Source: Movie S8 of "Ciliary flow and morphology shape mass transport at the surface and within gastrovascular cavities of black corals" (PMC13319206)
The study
The authors compare two black corals from Gran Canaria, the bushy, branched Antipathella wollastoni and the whip-like Stichopathes sp. They ask how colony shape and beating cilia relate to water movement and exchange, outside the tissue and inside the gastrovascular system.

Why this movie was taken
It is part of the observations of the inside of living tissue by light microscopy. It shows a tentacle of A. wollastoni, untreated as far as stated. Fragments of about 1 cm were held in seawater in a thin chamber on a glass slide. The image is a single colour transmitted-light view, probably DIC on an Olympus BX53 (not stated for this movie). There is no fluorescent marker; colours are those of the tissue and the optics. Small particles serve as flow tracers; the paper mentions non-motile Nannochloropsis algae (2-3 µm) and naturally occurring particles. The focal plane differs between the first and last frames. No clock or scale bar is visible in those frames; frame interval and playback speed are not given, and many frames are repeats.

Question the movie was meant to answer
Is there any particle movement inside the tentacle and in the water along its surface, and if so, where and in what pattern?

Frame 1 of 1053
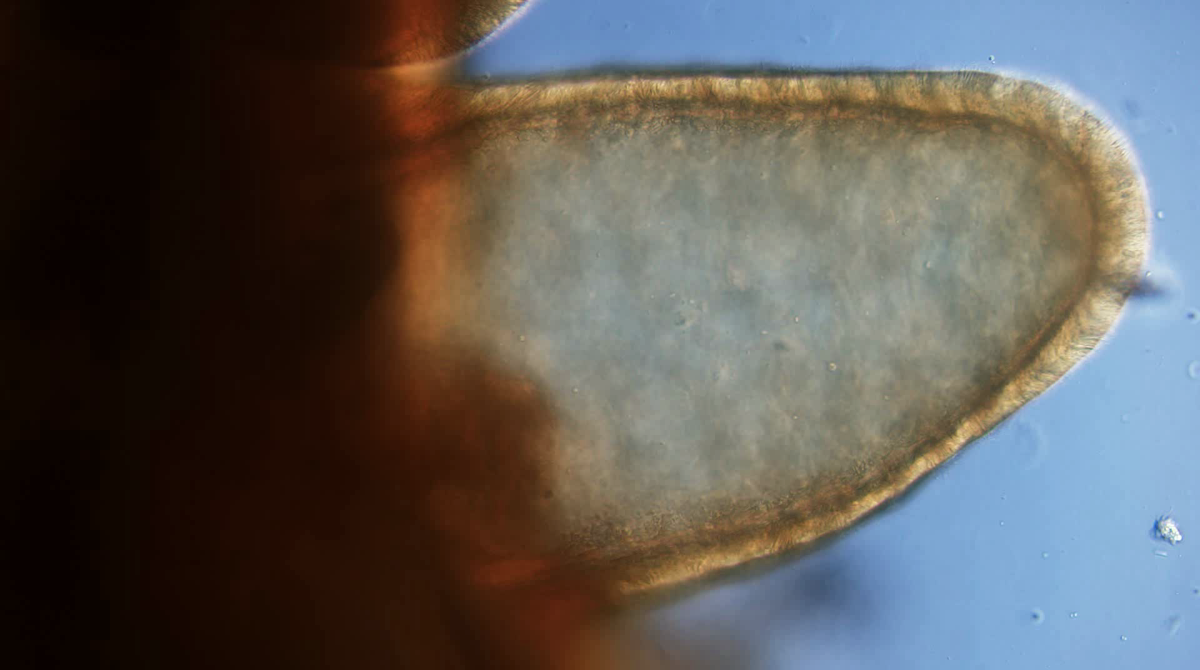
This tentacle is a hollow, blind-ended outgrowth of an A. wollastoni polyp, and its lumen is expected to be continuous with the gastrovascular system that distributes food and gases through the colony. In optical section its wall is a thick outer layer with fine striations perpendicular to the surface, fitting tall, narrow epidermal cells packed with stinging and adhesive capsules. A darker line along its inner side probably marks the thin mesoglea and the gastrodermis facing the lumen. The opaque mass at the base is presumably the polyp body and neighbouring tissue, too thick to transmit much light.

Anthozoans commonly carry cilia on both epithelia: outer cilia stir the water against the surface, and inner ones move the gastrovascular fluid. Black corals lack a large pumping organ, so ciliary beating, helped by muscular changes of shape, is the likely drive. The movie uses particles to test whether both compartments flow, and in what pattern.

At this moment the tentacle is extended and rounded at the tip, with an intact-looking wall, so it is probably inflated by internal fluid. Small refractile particles overlie the pale interior, and others lie in the seawater outside. Those over the interior could be in the lumen or above or below it, and a single frame cannot show flow; individual cilia are not resolved with confidence.

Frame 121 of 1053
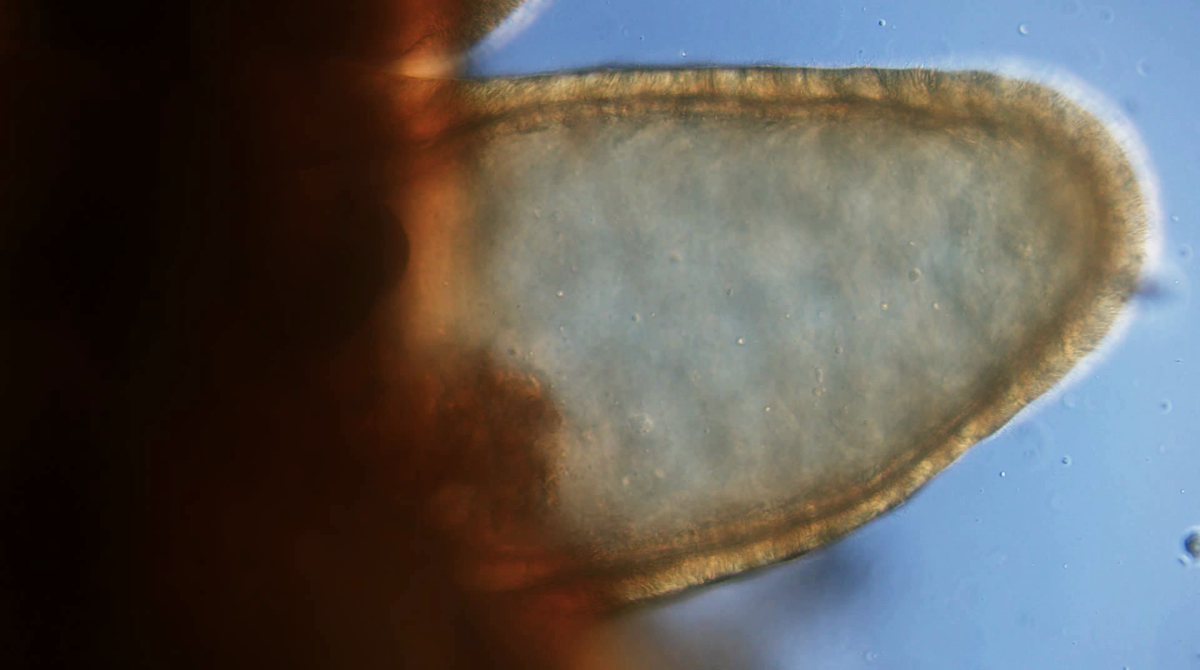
The fluid inside the tentacle and the water around it already flow in opposite directions past tissue that stays nearly still. Particles overlying the interior stream from near the tip toward the polyp body in a broad fan; nearly all that can be followed go this way, and toward the base they slow by about a third and bend toward the straighter flank. A few fainter ones go the other way at the edges: near the polyp body some curve tipward beside that flank, and near the tip a couple move tipward before turning across. The stream therefore looks like part of a loop that stays within the tentacle's outline, which favours the lumen over water above or below it. No contraction or bending accompanies it, so beating gastrodermal cilia are the likely drive, though none can be made out.

Outside, particles along both flanks travel toward the tip at speeds comparable to the internal stream, while a large aggregate off the sloping flank drifts away about ten times more slowly. Opposite directions inside and out, and fast water only near the tissue, do not fit drift of the whole chamber; epidermal cilia are the likely source.

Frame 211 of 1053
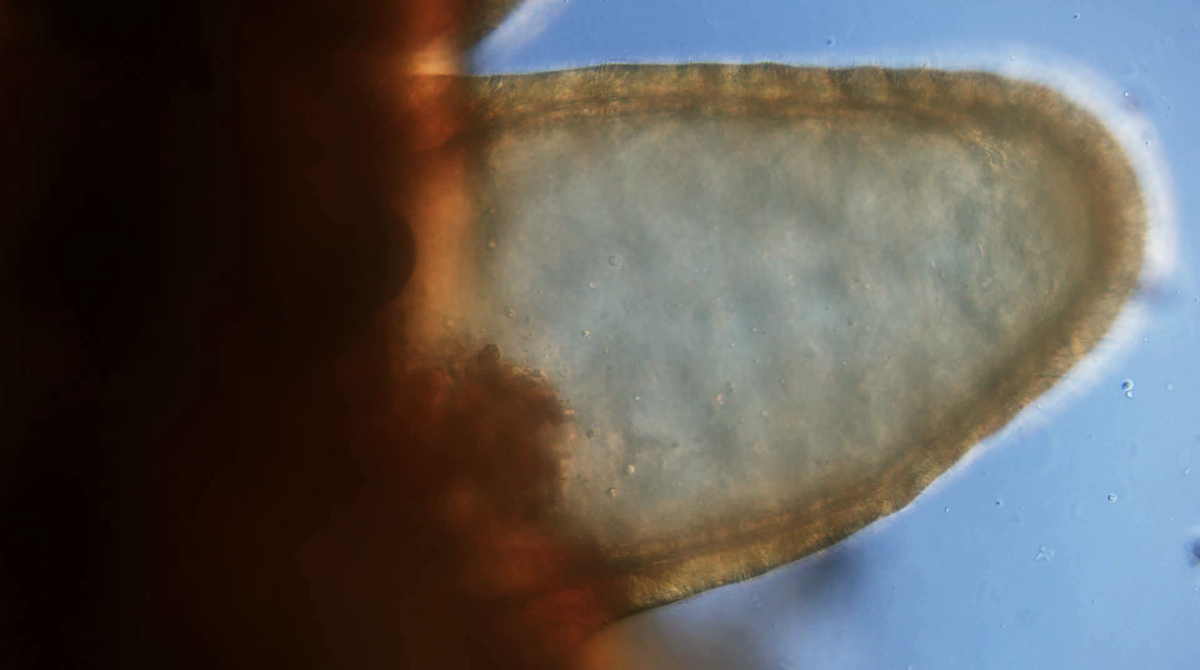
The fluid inside the tentacle is circulating, not just running one way. In the distal half, particles run from near the tip toward the polyp body while the wall and mottled tissue stay put. In the basal half, the stream slows and swings across toward the straighter flank, and beside that flank a few particles curve round and move slowly back toward the tip. A blind tube needs such an outward stream, and here it runs along the straighter flank, fainter and probably partly out of focus. Near the tip, one particle also moves tipward. The particles stay within the tentacle's outline and turn where the walls would turn them, so they are probably in the lumen, driven by ciliated gastrodermis. Such circulation would keep gastrovascular fluid exchanging with the polyp cavity.

Outside, particles close to the sloping flank travel toward the tip at least as fast as the distal internal stream, and those beside the straighter flank go the same way faster still. Farther off the sloping flank, water moves at a fraction of that speed. Opposed streams past a still wall exclude simple drift of the chamber and fit epidermal cilia moving water along the outer surface.

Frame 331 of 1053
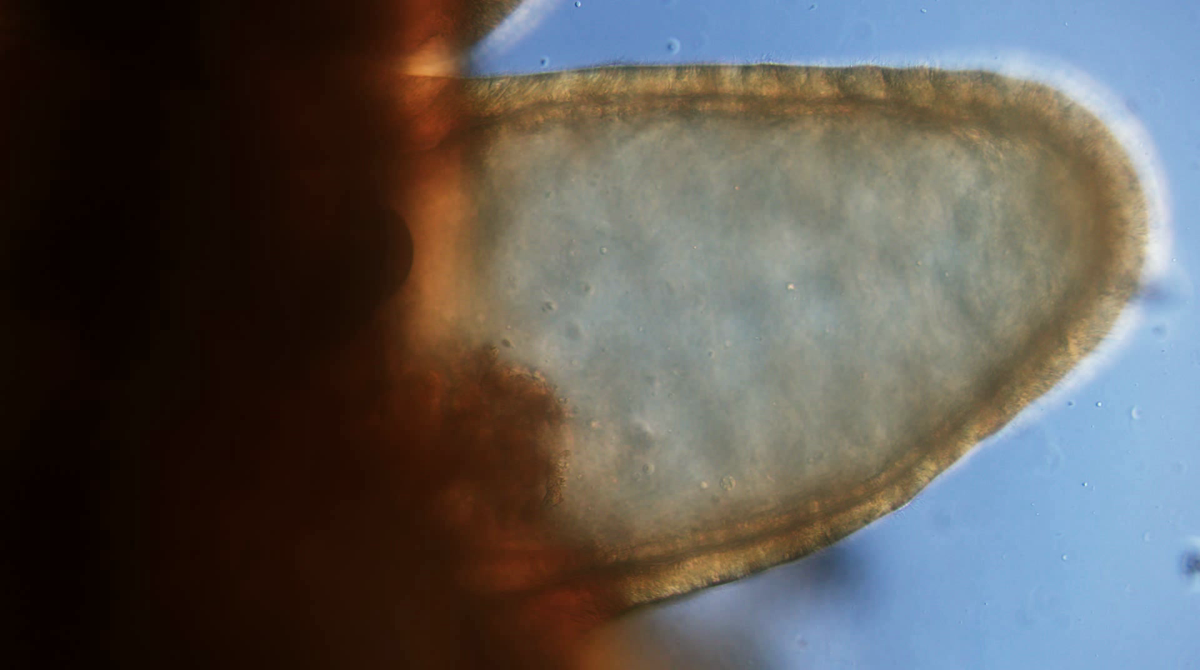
The lumen fluid keeps circulating, and more of the circuit shows. Many particles in the basal half leave the baseward stream and sweep across toward the straighter flank, and several then curve tipward beside it. Farther along that flank, fainter particles move tipward. Near the tip, individual particles run tipward, halt and then turn back. Tipward flow along one side, turns at both ends and baseward flow along the other make a closed loop inside the tentacle, as expected of a blind tube stirred by ciliated gastrodermis.

The water outside is probably driven by the tentacle's own epidermis. Beside the straighter flank, a particle that appears near the polyp body travels steadily toward the tip, close to the surface, and another follows. A particle pair farther off the sloping flank moves about ten times more slowly, drifting along a shallow arc that turns away from the tip. Fast water at the surface with slow, curving water farther out fits ciliary pumping better than drift of the whole chamber.

The tentacle stays inflated without contracting. Focus now cuts the wall more cleanly, with a faint fringe of projections that could be cilia or the sensory hairs of stinging cells; no beating can be read from them.

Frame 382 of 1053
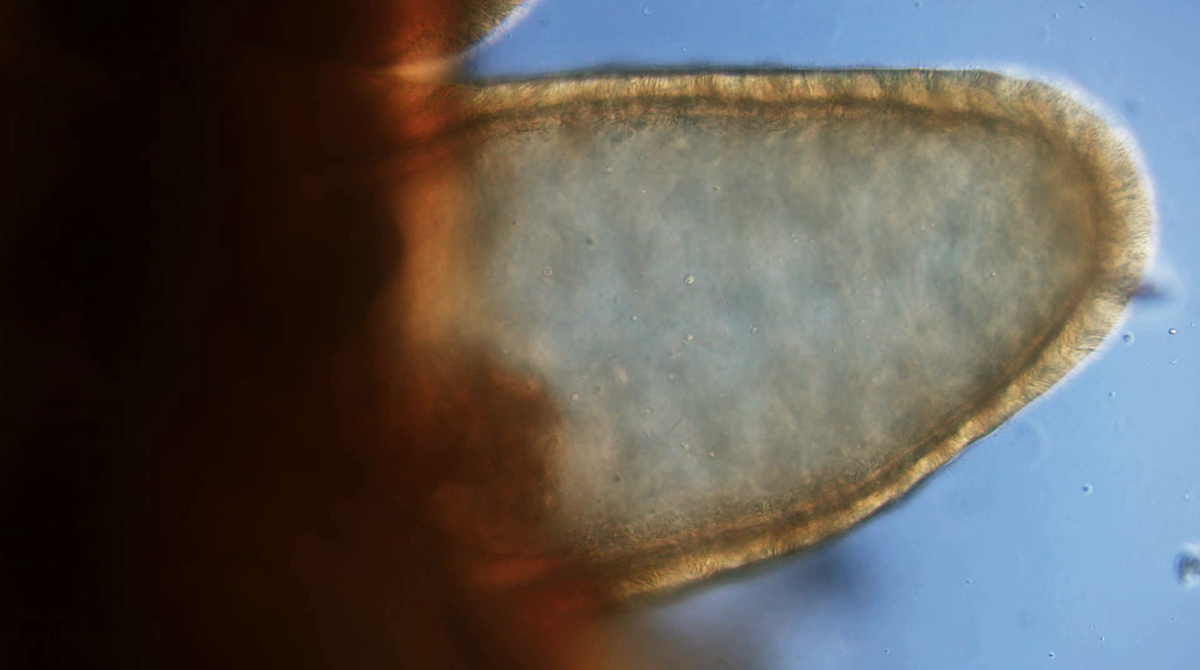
The lumen fluid is still flowing toward the polyp body through the basal half, where nearly every particle that can be followed moves baseward while bending toward the straighter flank. Near the tip on the straighter-flank side, a particle cluster comes into focus and drifts the other way, toward the tip, over several successive positions before it blurs. It is clear evidence of the outward stream that must balance the baseward one, and the two run along opposite sides of the tentacle. The gastrodermis is the likely driver, since the tentacle does not contract.

The epidermis is still carrying seawater toward the tip. Particles beside the straighter flank move quickly, and late in the interval one just off the sloping flank advances tipward past wall that keeps its place. Particles farther off the sloping flank move slowly and outward, and the large aggregate stays almost where it was. Transport concentrated at the tissue surface fits epidermal cilia stirring the boundary layer, where gases and food are exchanged.

Refocusing accounts for the sharper wall: short, dark, rod-like elements stand perpendicular in the tip epidermis, probably stinging capsules, and a granular layer inside the probable mesoglea line fits gastrodermis. Ciliary beating remains unresolved.

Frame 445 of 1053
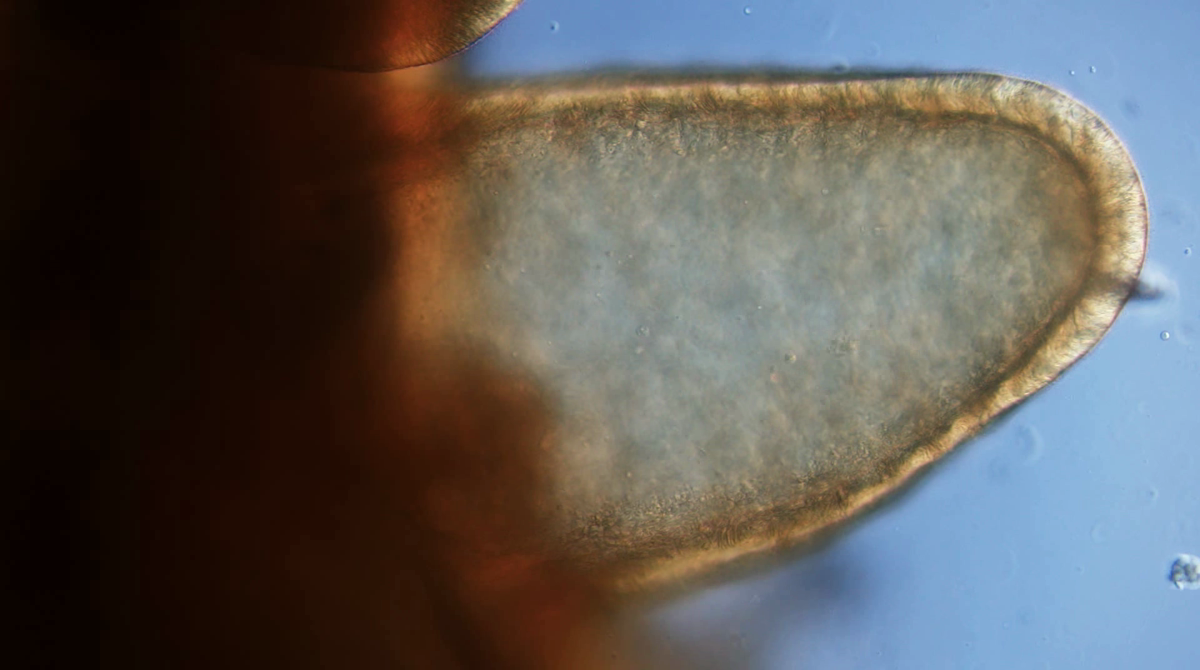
The fluid inside the tentacle turns round at the blind tip, and a particle cluster shows the turn. It starts near the tip on the straighter-flank side, still moving tipward, swings across inside the tip wall, comes sharply into view on the sloping-flank side and then runs toward the polyp body several times faster than it arrived. It is probably the same cluster that drifted tipward before, since it can be followed, blurred, through the bend. Single particles nearby take parallel baseward paths, and one or two trace the same curve. The turn hugs the inner face of the tip wall, which is strong evidence that the particles are in the lumen, not in the seawater above or below.

This joins the outward stream to the inward one without any contraction, as continuous beating by gastrodermal cilia would do. Fluid carrying gases and food would then reach even the closed end of the tentacle and return to the polyp cavity.

In the water off the sloping flank near the tip, a particle barely drifts and the large aggregate moves slowly, so bulk drift of the chamber cannot explain the internal streams. Refocusing reveals more of the granular layer inside the wall, probably gastrodermis; cilia remain unresolved.

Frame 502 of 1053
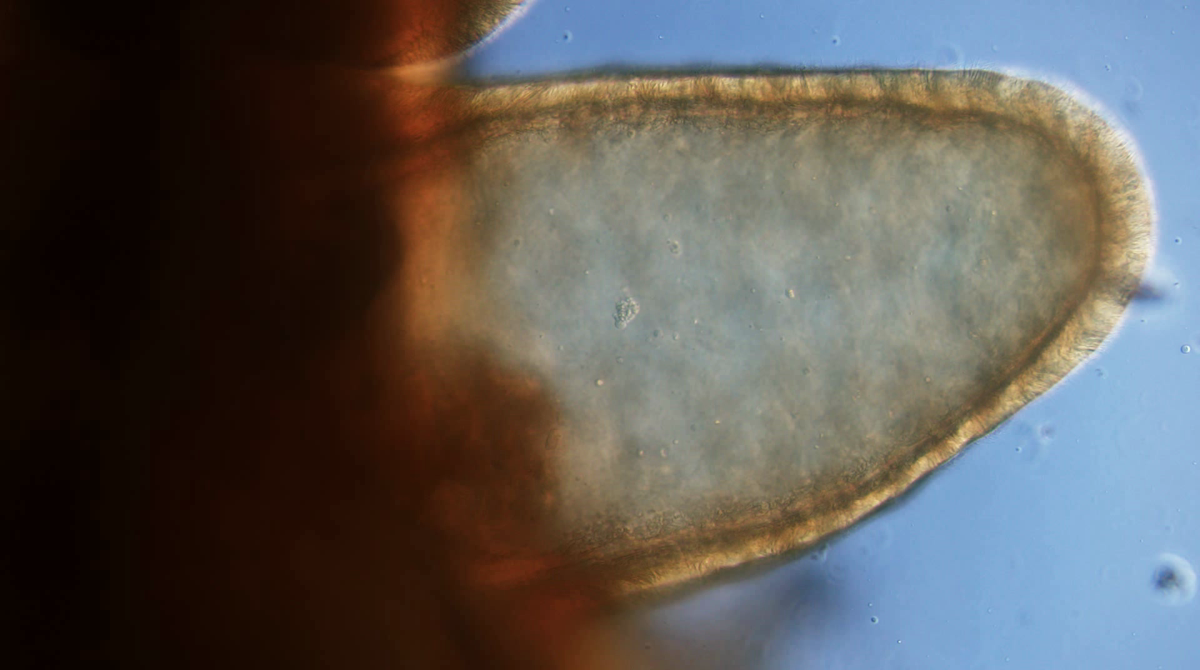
The lumen fluid is still streaming toward the polyp body, and the whole stream now shows where it slows. The particle cluster followed before runs from the sloping-flank half toward the base, falls to roughly a third of its starting speed and veers toward the tentacle's midline, changing shape on the way as if tumbling or loosening. Other particles do the same: those in the distal half move about twice as fast as those near the base, and all of the basal ones are bending toward the straighter flank. The cluster has therefore entered the region where the stream spreads and turns across the tentacle, not a local stall. Nearer the tip, single particles keep moving baseward at full speed.

At the current focus, the particles are sharp along with the wall profile while the mottled overlying tissue is blurred, which fits particles between the walls, driven by gastrodermal cilia.

Outside, particles close to the sloping flank move tipward, and one beside the straighter flank goes faster, while the distant aggregate hardly moves, again fitting epidermal ciliary transport. The tentacle does not contract; ciliary beating remains unresolved.

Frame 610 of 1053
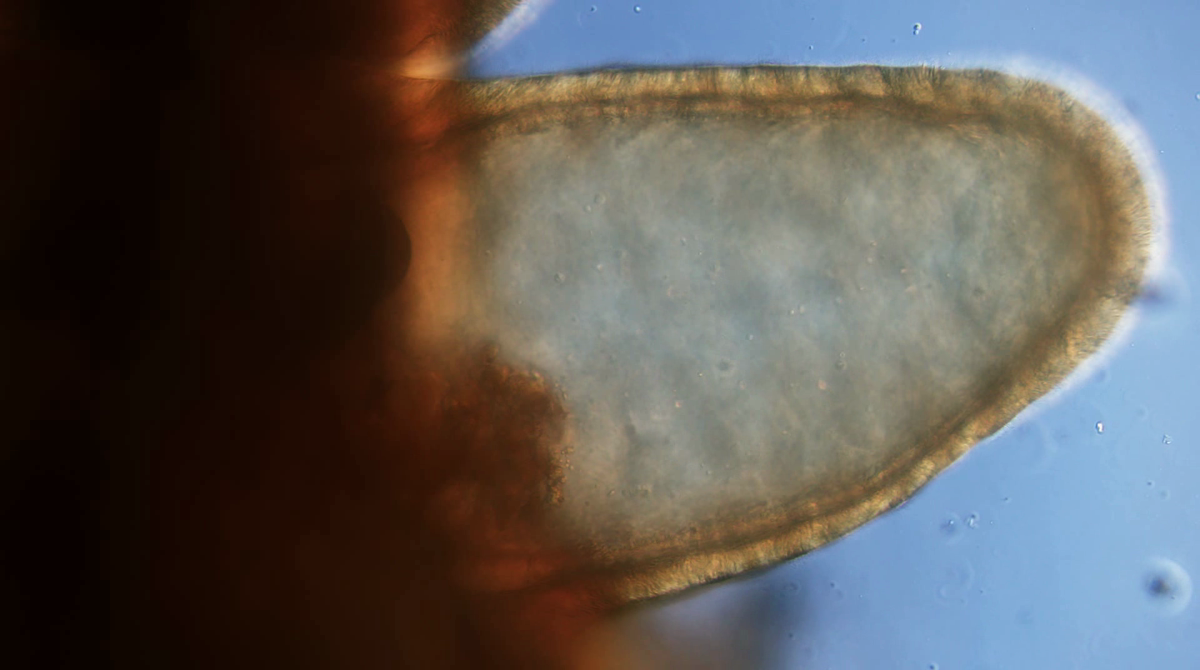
The epidermis is still moving seawater tipward, and the outer stream shows a gradient. A particle hugging the sloping flank starts near the base and can be followed through several positions most of the way to the tip, along the curve of the wall. Fainter particles farther off the surface travel the same way at roughly half that speed, and the distant aggregate barely shifts. Beside the straighter flank, near-surface particles are as fast or faster. Flow fastest at the surface is what cilia pumping a thin boundary layer would produce, helping renew water where gases and food are exchanged.

Inside, dozens of particles run baseward at about the speed of the near-flank water and slow as they bend toward the straighter flank near the base. A few complete the picture: near the polyp body, particles curve round and move tipward beside that flank, and near the tip one moves tipward, turns sharply and comes back. Gastrodermal transport therefore continues as a closed circulation. The large cluster slows further as it crosses toward the straighter flank, then fades, probably because it leaves the focal plane in this turning fluid. The tentacle remains inflated without contracting, and ciliary beating is unresolved.

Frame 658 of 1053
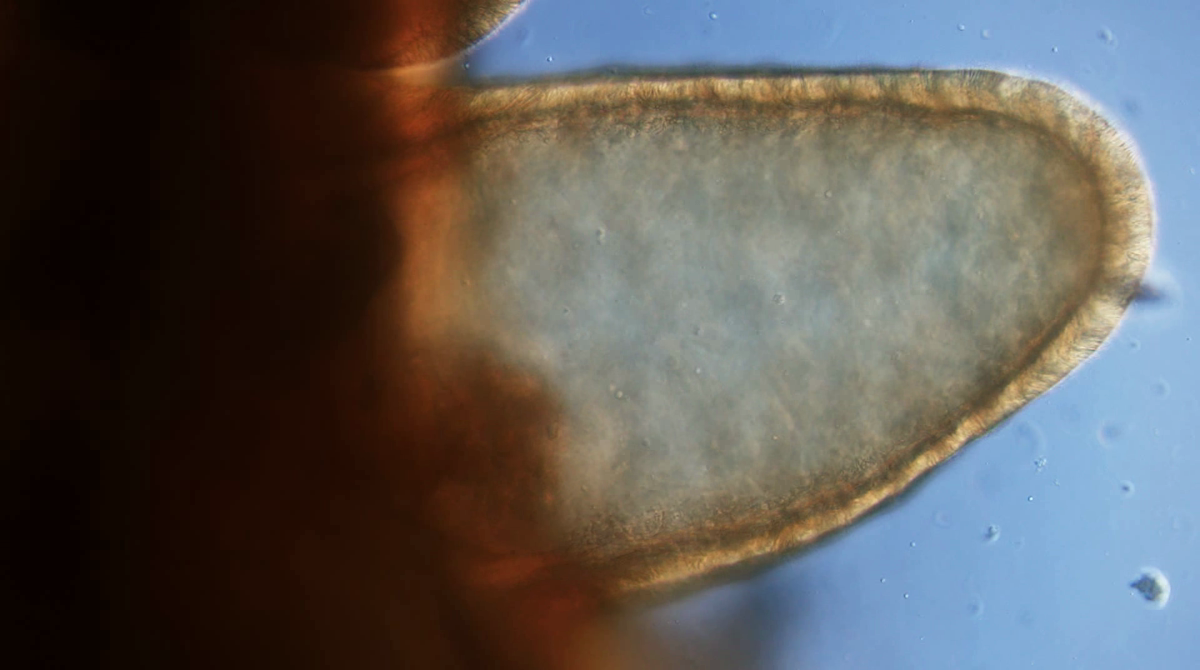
The lumen stream toward the polyp body continues throughout, and it is broad. Particles across the distal half shift baseward together, and those nearer the base move more slowly and bend toward the straighter flank, as they did before. Near the tip, one particle moves tipward and begins to turn across inside the tip wall, so the circulation probably still turns at the closed end. Gastrodermal cilia acting over much of the lumen wall would give such a broad, steady flow; a narrow jet or a squeeze would not.

Outside, several particles off the sloping flank travel tipward at somewhat less than the internal speed, while those beside the straighter flank move about twice as fast as the internal stream. The large aggregate farther out moves several times more slowly, again fitting epidermal ciliary transport close to the surface.

Refocusing, rather than contraction, makes the tip wall look narrower. Its tall epidermis now shows fine, slanting elements, probably capsules and cell borders, above a crisp inner boundary. Particles over the interior are sharp in this near-midplane view, which supports a position in the lumen; beating cilia remain unresolved.

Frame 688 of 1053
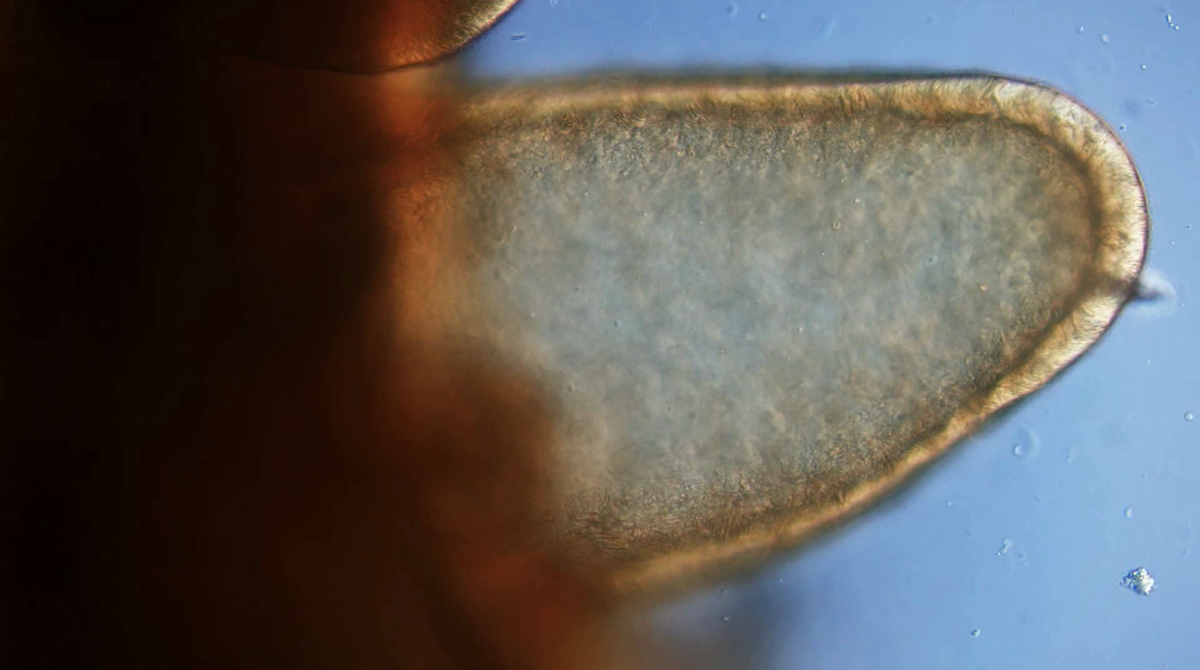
The epidermis is carrying water tipward along the straighter flank as well as the sloping one, supporting transport generated around the tentacle's surface. A small particle just outside the wall rounds the shoulder toward the tip in successive positions, at a steady and rapid pace. Beyond the tip, on the sloping-flank side, particles drift slowly outward and the large aggregate hardly moves. Surface streams converging at the tip would have to leave it, and that slow outward drift fits such a departure.

Inside, several particles still run baseward in the distal half and, more slowly, near the base, all in the same direction, so gastrodermal transport continues. Focus is leaving the midplane: the granular layer along both flanks, probably gastrodermis seen obliquely, sharpens as lumen particles grow fainter, so their loss of contrast does not mean flow stopped.

A strand beside the tip keeps its place against the epidermis despite the passing water, so it is probably attached mucus or caught debris. The tentacle does not contract, and cilia remain unresolved.

